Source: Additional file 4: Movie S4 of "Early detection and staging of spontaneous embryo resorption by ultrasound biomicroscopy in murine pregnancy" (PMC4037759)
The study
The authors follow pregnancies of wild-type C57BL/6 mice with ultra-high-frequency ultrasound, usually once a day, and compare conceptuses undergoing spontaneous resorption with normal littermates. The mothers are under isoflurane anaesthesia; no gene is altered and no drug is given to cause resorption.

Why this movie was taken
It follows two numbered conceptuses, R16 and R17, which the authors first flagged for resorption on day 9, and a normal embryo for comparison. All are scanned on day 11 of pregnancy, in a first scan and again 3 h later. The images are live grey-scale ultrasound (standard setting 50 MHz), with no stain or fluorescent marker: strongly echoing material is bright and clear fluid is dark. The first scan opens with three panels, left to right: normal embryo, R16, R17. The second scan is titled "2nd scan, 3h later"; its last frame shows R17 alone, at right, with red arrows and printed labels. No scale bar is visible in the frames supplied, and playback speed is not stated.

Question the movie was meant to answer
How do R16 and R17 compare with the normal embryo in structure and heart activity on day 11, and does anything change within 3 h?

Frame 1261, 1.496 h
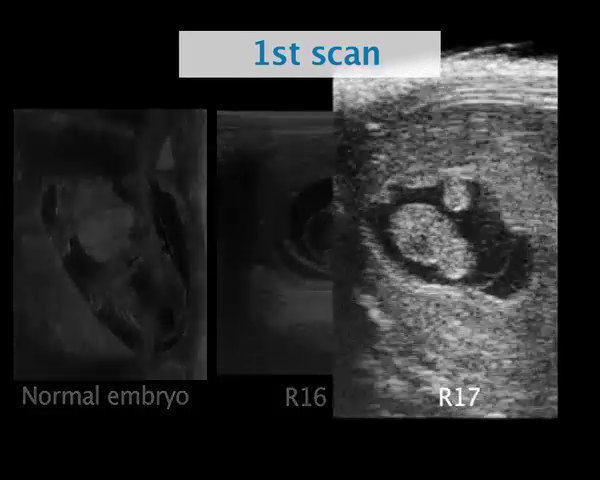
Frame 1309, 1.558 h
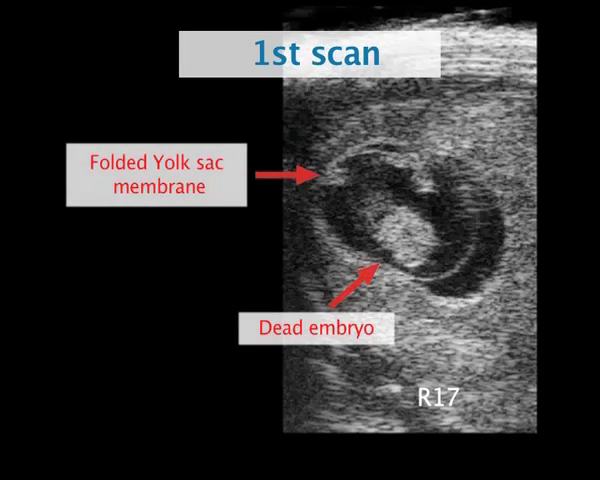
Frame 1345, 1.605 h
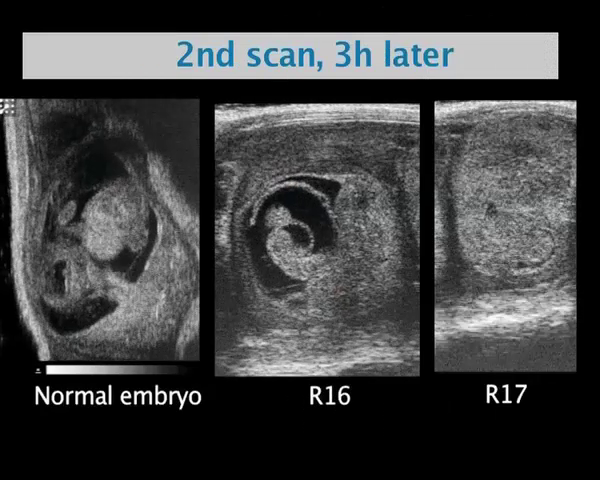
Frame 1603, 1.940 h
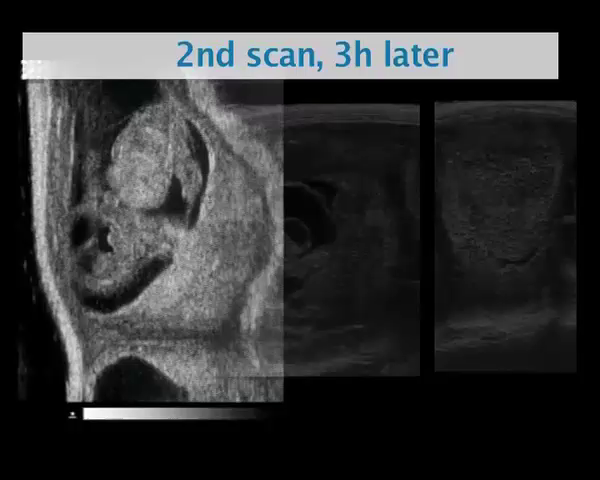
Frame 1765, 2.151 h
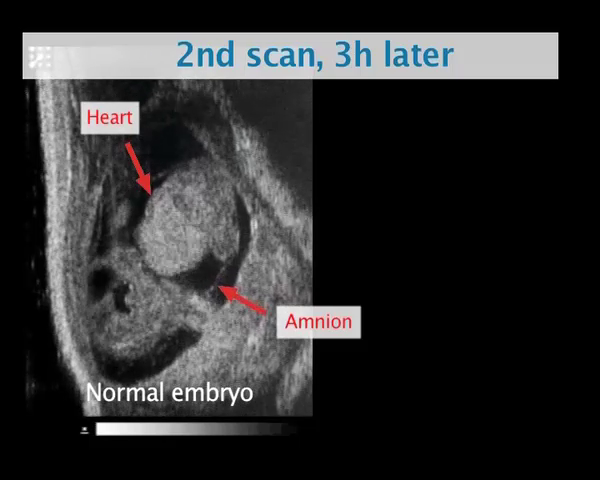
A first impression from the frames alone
R17's fluid chamber, compact dead embryo and folded yolk sac are no longer found 3 h later. Seen: the late first-scan sections show a compact body (labelled dead) and folded yolk sac in clear fluid. No supplied second-scan section reopens that chamber; there are only clefts, fine curved echoes and tissue labelled embryo remnants. Inference: if real, the loss is too fast for cell-by-cell phagocytic clearance and suggests an abrupt mechanical step, such as fluid escape, rupture or compression by uterus and decidua, after a slower phase in which the dead body stays compact. Caution: some first-scan sections (frames 109, 745, 1231) also look nearly solid because they pass the chamber's edge, and the second scan replays a short sweep.

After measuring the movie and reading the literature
Dead mouse embryo's fluid chamber disappears within hours
In one dead mouse embryo, an open fluid chamber seen by ultrasound is absent from the sections shown three hours later, and the authors had already reported that this embryo seemed to have passed out of its cavity into the uterine lumen.

This is one conceptus, seen twice. The step that would explain the change was not filmed, the second scan is a short replayed sweep, and no histology of R17's embryo exists.

On day 11 R17 is already dead. In the first scan its compact body lies in a clear, fluid-filled chamber beside a folded yolk sac. Three hours later the displayed sections show solid tissue, thin clefts, a fine curved echo and a bright spot, but no open chamber holding a body.

With equal boxes, 10 of 14 first-scan phases contain 1619-3369 display pixels of echo-free area; none of 14 second-scan phases does. The largest dark patch inside the second-scan site is 177 pixels, against 2821 before. The chamber of the neighbour R16 is found in both scans. Some results count against a simple reading. Four of 14 first-scan phases cross the edge of the intact chamber and look nearly as solid as the second scan. Boxes that include gaps beside the site shrink the contrast. Both clips repeat every 70 frames, so 56 of 70 phases were not sampled. View and scale also changed.

The best account is that the chamber wall opened, fluid was lost, and the dead embryo passed into the uterine lumen. It is the authors' own account. The caption says R17 seemed to be outside its cavity in the lumen; at collection the embryo was lost and only Reichert's membrane was found there. The paper shows the same end state in R13, with a ruptured decidua capsularis. Their 2020 histology of these resorptions describes embryonic death, then rupture of the vesicle and abortion into the lumen, with contraction rings in the uterine muscle.

The first reader's mechanism is therefore partly supported. Escape or rupture fits; suddenness and compression are untested, and the change may have taken any time up to about three hours. Scanning itself could have contributed.

Identity needs caution. The main text names R13 and R16 as the embryos in the lumen, citing this movie, and the later paper calls R16 an empty cup. The movie shows R16 still in its chamber and R17 emptied. A label slip in the text, or R16 emptying before collection, would each explain this; identity rests on printed labels.

The observation holds for the displayed sections and is already published. What remains is a modest upper time limit from one site.

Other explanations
1. The second sweep misses the chamber, about 0.17. For: 4 of 14 first-scan phases also miss it; 56 of 70 second-scan phases unseen; different view. Against: that sweep passes from the site's margin through a bright spot to a lumen cleft, and the authors, who scanned live, report displacement.
2. Wrong or swapped conceptus, about 0.08. For: the text names R13 and R16 as embryos in the lumen and cites this movie; the 2020 paper calls R16 an empty cup, while the movie shows R16 still in its chamber. Against: pericardial swelling marks R16 in both scans; positions are said to match at dissection except for stated early miscounts.
3. Collapse, leak or bleeding in place without expulsion, about 0.10. For: fluid loss and yolk-sac folding are already present in the first scan, and haemorrhage is common in these sites. Against: the caption locates the embryo in the lumen.
Scanning or anaesthesia may have hastened the step; untested, and compatible with the main account.

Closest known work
PMC4037759 (source, opened): the same conceptus and event, read as the embryo lying in the uterine lumen; no measurement of the chamber and no discussion of force or duration.
PMC6953269 (opened; nearest other paper, histology of the same 23 resorptions): apoptosis first, then rupture of the embryonic vesicle and abortion into the uterine lumen, with haemorrhage, neutrophils and contraction rings of uterine muscle. This is the proposed slow-then-rapid sequence in fixed tissue. It differs in having no live before/after pair and only placental parts of R17.
PMC11180618 (not opened, listed): mouse uterine contractions in early pregnancy; a lead only.
Left as new: the pixel measurement of one emptied site and its use as an upper time limit.

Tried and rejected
The first dark-area pass dropped patches touching the box edge, which discarded real chamber fluid. Wide boxes counted gaps beside the site. A check cropped them but used unequal boxes; a check repeats it with equal boxes and patch positions. Speckle size as a ruler was not used to calibrate, because the editors resized the panels. An R16/R17 swap was looked for across days and scans: the movie's labels look consistent but this is not proof. Searches for capsular rupture, pressure-driven expulsion and hare resorption found nothing closer than PMC6953269.

